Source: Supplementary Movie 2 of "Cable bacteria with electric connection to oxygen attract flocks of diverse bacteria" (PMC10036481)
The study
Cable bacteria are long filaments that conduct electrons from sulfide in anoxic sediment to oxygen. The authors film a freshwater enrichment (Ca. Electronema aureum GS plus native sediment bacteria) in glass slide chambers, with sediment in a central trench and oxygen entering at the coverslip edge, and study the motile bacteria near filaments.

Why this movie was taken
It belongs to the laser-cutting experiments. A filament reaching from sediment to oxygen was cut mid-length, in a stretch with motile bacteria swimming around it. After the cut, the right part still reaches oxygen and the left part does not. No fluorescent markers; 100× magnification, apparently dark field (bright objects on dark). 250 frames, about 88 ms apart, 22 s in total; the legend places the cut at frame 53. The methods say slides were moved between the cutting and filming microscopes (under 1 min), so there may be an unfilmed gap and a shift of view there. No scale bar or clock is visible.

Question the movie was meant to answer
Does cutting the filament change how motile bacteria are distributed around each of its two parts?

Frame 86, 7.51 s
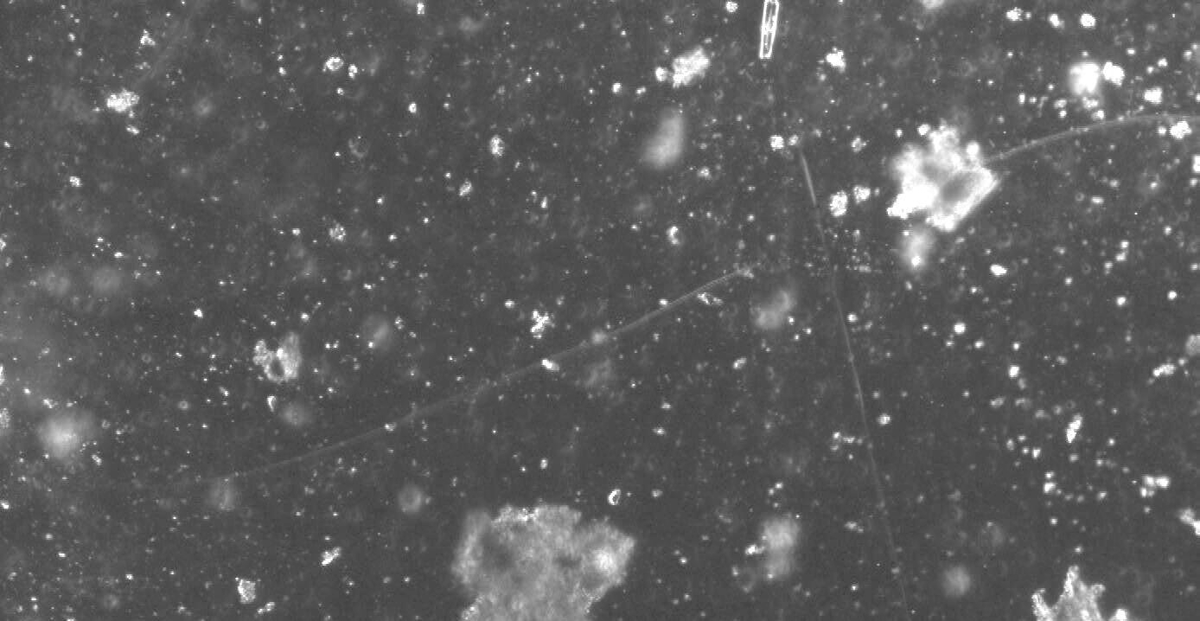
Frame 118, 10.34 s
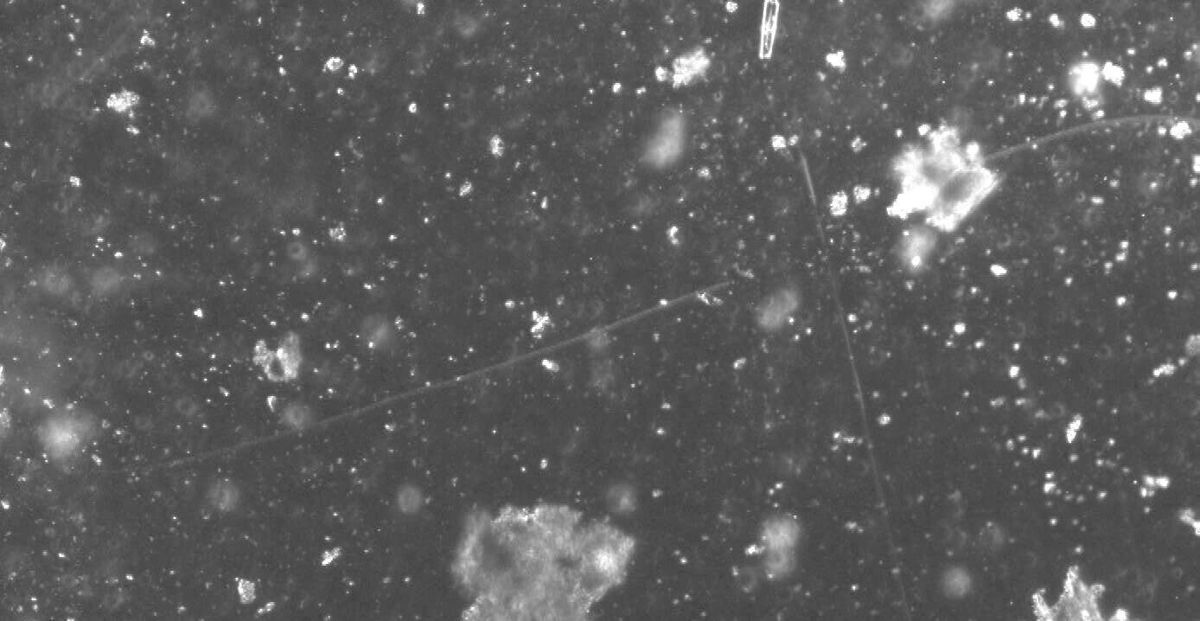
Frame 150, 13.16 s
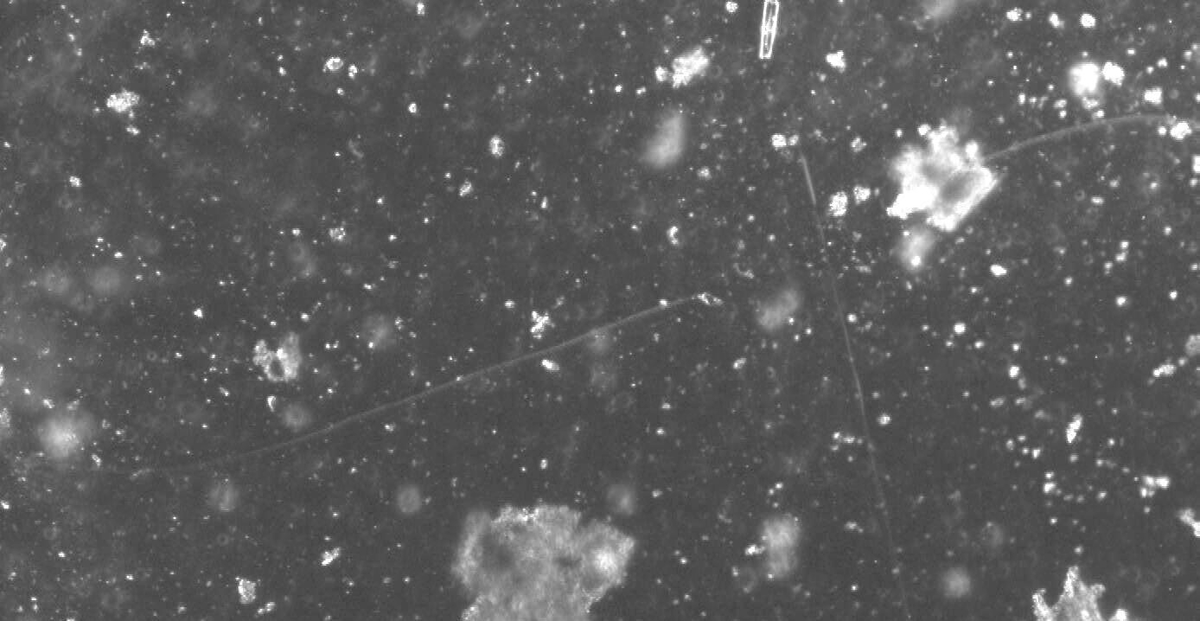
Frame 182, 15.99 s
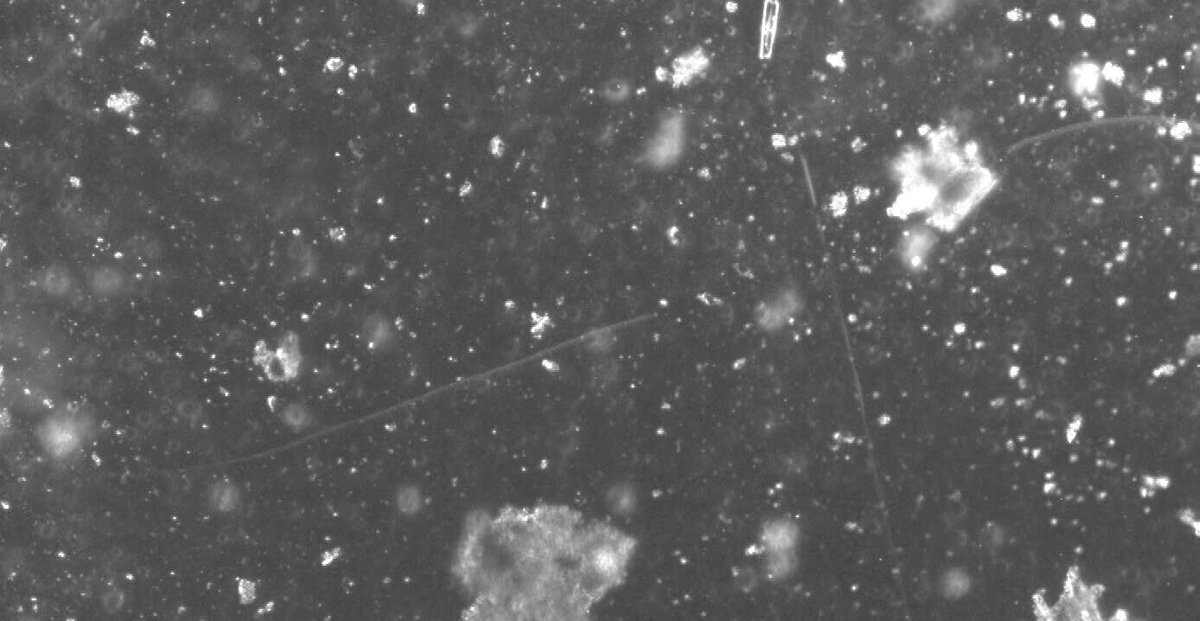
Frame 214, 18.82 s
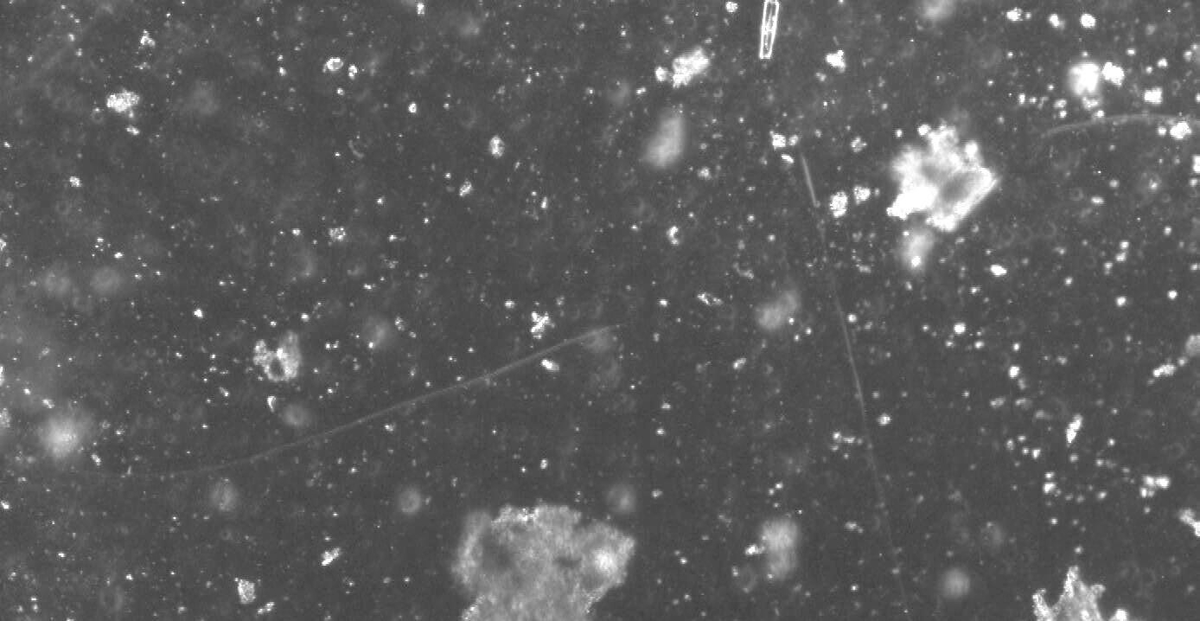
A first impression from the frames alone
The connected part slides along its own curve like a train on a track. Seen: once the bow has formed it keeps nearly the same shape, and from about 15 s the free end travels along the curve that the body occupied earlier instead of cutting across it. Inference: a filament pulled only from its far end, with little lateral hold, should straighten. Keeping the curve suggests thrust or adhesion distributed along its length, perhaps through surface contact or a secreted track. This discriminates between gliding and pulling, a question the notes left open.

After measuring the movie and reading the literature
A cut cable bacterium slides roughly along itself
In one filmed cut of one living bacterial 'cable', the oxygen-side piece slid away and stayed bowed, close to the curve it had been lying along, but the film cannot tell whether it pushed itself along its length or was pulled as a stiff, bent thread.

The tests that would decide the cause could not be run: there is one cut of one filament, no dead or passively pulled control, no stiffness measurement and no slime stain. What follows is description, plus one exclusion.

Seen: after the cut, the oxygen-side piece (1 of 1) withdraws lengthwise and stays bowed. Its free end passes behind the aggregate, emerges near frame 172 and moves on at an uneven 0.9-1.6 px per frame. The sagitta is 6.7 px at frame 66, dips to 5.7 at frame 114 and is 7.1 at frame 162, so the bow does not flatten lastingly. The end never cuts inside the curve.

'Like a train on a track' is too strong. Before the end arrives, the left part of the curve drifts 5-7 px toward its convex side and the right edge drops 7-8 px. The end stays within 1 px of the frame-165 path until frame 198, then strays outward by up to 5.7 px; against the frame-68 path it is 5-10 px off.

The bow arose abruptly: within about three frames the right edge dropped 18 px while the left part stayed still, so that part was not held sideways at that moment. Since the shape can change in about 0.2 s, a bow lasting 15 s is probably a mechanical balance of stiffness, built-in bend, contact or adhesion (inference).

The first reader argued that a filament pulled from its far end should straighten. A limp one should: in simulation it moves inward, opposite to the filament. Pinning the rope at the debris clump reduces this to about 1 px, but the clump lies on the convex side, so that pin is not realistic for a taut filament. This counts against my own guide explanation, as does the good fit of a uniform arc. The simulation has no bending stiffness. The movie thus excludes a limp towed rope, not a stiff or pre-bent filament that is pulled.

Movie 1, an uncut filament (1 of 1), straightens, then buckles, moving up to 182 px sideways at x=800, about 20 um, with lasting kinks. That filament neither follows a track nor is held laterally. In Fig. 2B another filament's cut-off part is also displaced sideways.

The left, disconnected piece also recedes, oppositely and at similar speed, and its surface texture moves with its tip, so lengthwise sliding is not special to the connected piece. On the right piece texture could not be resolved.

The source paper says only that filaments move more after a cut. Path reuse along EPS trails is already reported in cable bacteria (PMC12449579), and curvature-keeping backtracking in cyanobacteria (PMC12956854). Bjerg 2016 could not be read. What remains is one loosely path-following withdrawal after a cut, with its cause untested. Pulling a dead filament by one end past the same obstacles would decide.

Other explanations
A. Distributed thrust, adhesion or EPS track (about 30%). FOR: bow kept; the end never cuts inside; a limp end-pulled rope simulated with a guide at 1160, with or without the aggregate edge, moves inward at x=1050 (140.3 to 146.7 or 144.4 by frame 165) whereas the filament moved outward to 134.8; gliding along EPS trails is reported in cable bacteria. AGAINST: the snap; the 5-10 px drift off the path; no slime is visible or stained. Pinning the rope also at 1095 cuts the predicted change to about 1 px, but that pin is artificial because the clump is on the convex side; even then the outward motion is not reproduced.
B. Stiff, pre-bent filament pulled wholly from beyond the frame (about 20%). FOR: the snap suggests a released catch or stored tension; both pieces recede. AGAINST: withdrawal lasts at least 15 s without decaying, unlike simple recoil. Shape cannot separate B from the best reading; the model had no bending stiffness.
C. Bulk flow or stage drift (<3%): the pieces recede in opposite directions, drift <0.2 px. The particle flow test was dominated by stuck particles and is uninformative.
D. End disintegration (<5%): texture moves with the tip on the left piece; not shown on the right.

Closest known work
Nearest: PMC12449579 (opened at passages): cable bacteria repeatedly follow the same trajectory, gliding along stained EPS trails. Same: cable bacteria on slides, path reuse, proposed track. What is left as new: one cut piece withdrawing over seconds with its bow kept.
PMC12956854 (opened at passages): gliding Lyngbya keeps curvature on reversal and backtracks along its slime; different organism, on agar, no cut.
PMC11178357 (opened at passages): stiffness, thrust and friction of gliding cyanobacteria; no path-following test seen.
PMC11337825 (opened at passages): cable bacteria retract from an electrode once switched off; no shape analysis.
PMC4907201 (Bjerg 2016, motility of cable bacteria): not in the open collection, unread, so prior report there cannot be excluded.

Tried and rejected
First limp-rope run was numerically unstable; redone implicitly. Texture tracking on the right piece found nothing though the same test worked on the left, so it is uninformative; an earlier version was swamped by static particles. x=1078-1122 was masked by bright debris. Right-edge slopes (x>1176) were unstable and not used. A check opened a wrong paper. Scale: Fig. 1A gives about 0.11 um/px at 400x; about 0.45 um/px and 5-7 um/s for Movie 2 assumes the same camera and export, unverified. My first version gave a 226 px sweep for Movie 1, at x=1000 where the filament is steep; x=800 (182 px) is the fairer figure. It also treated the convex-side clump as a guide and called the speed near-constant; both withdrawn.

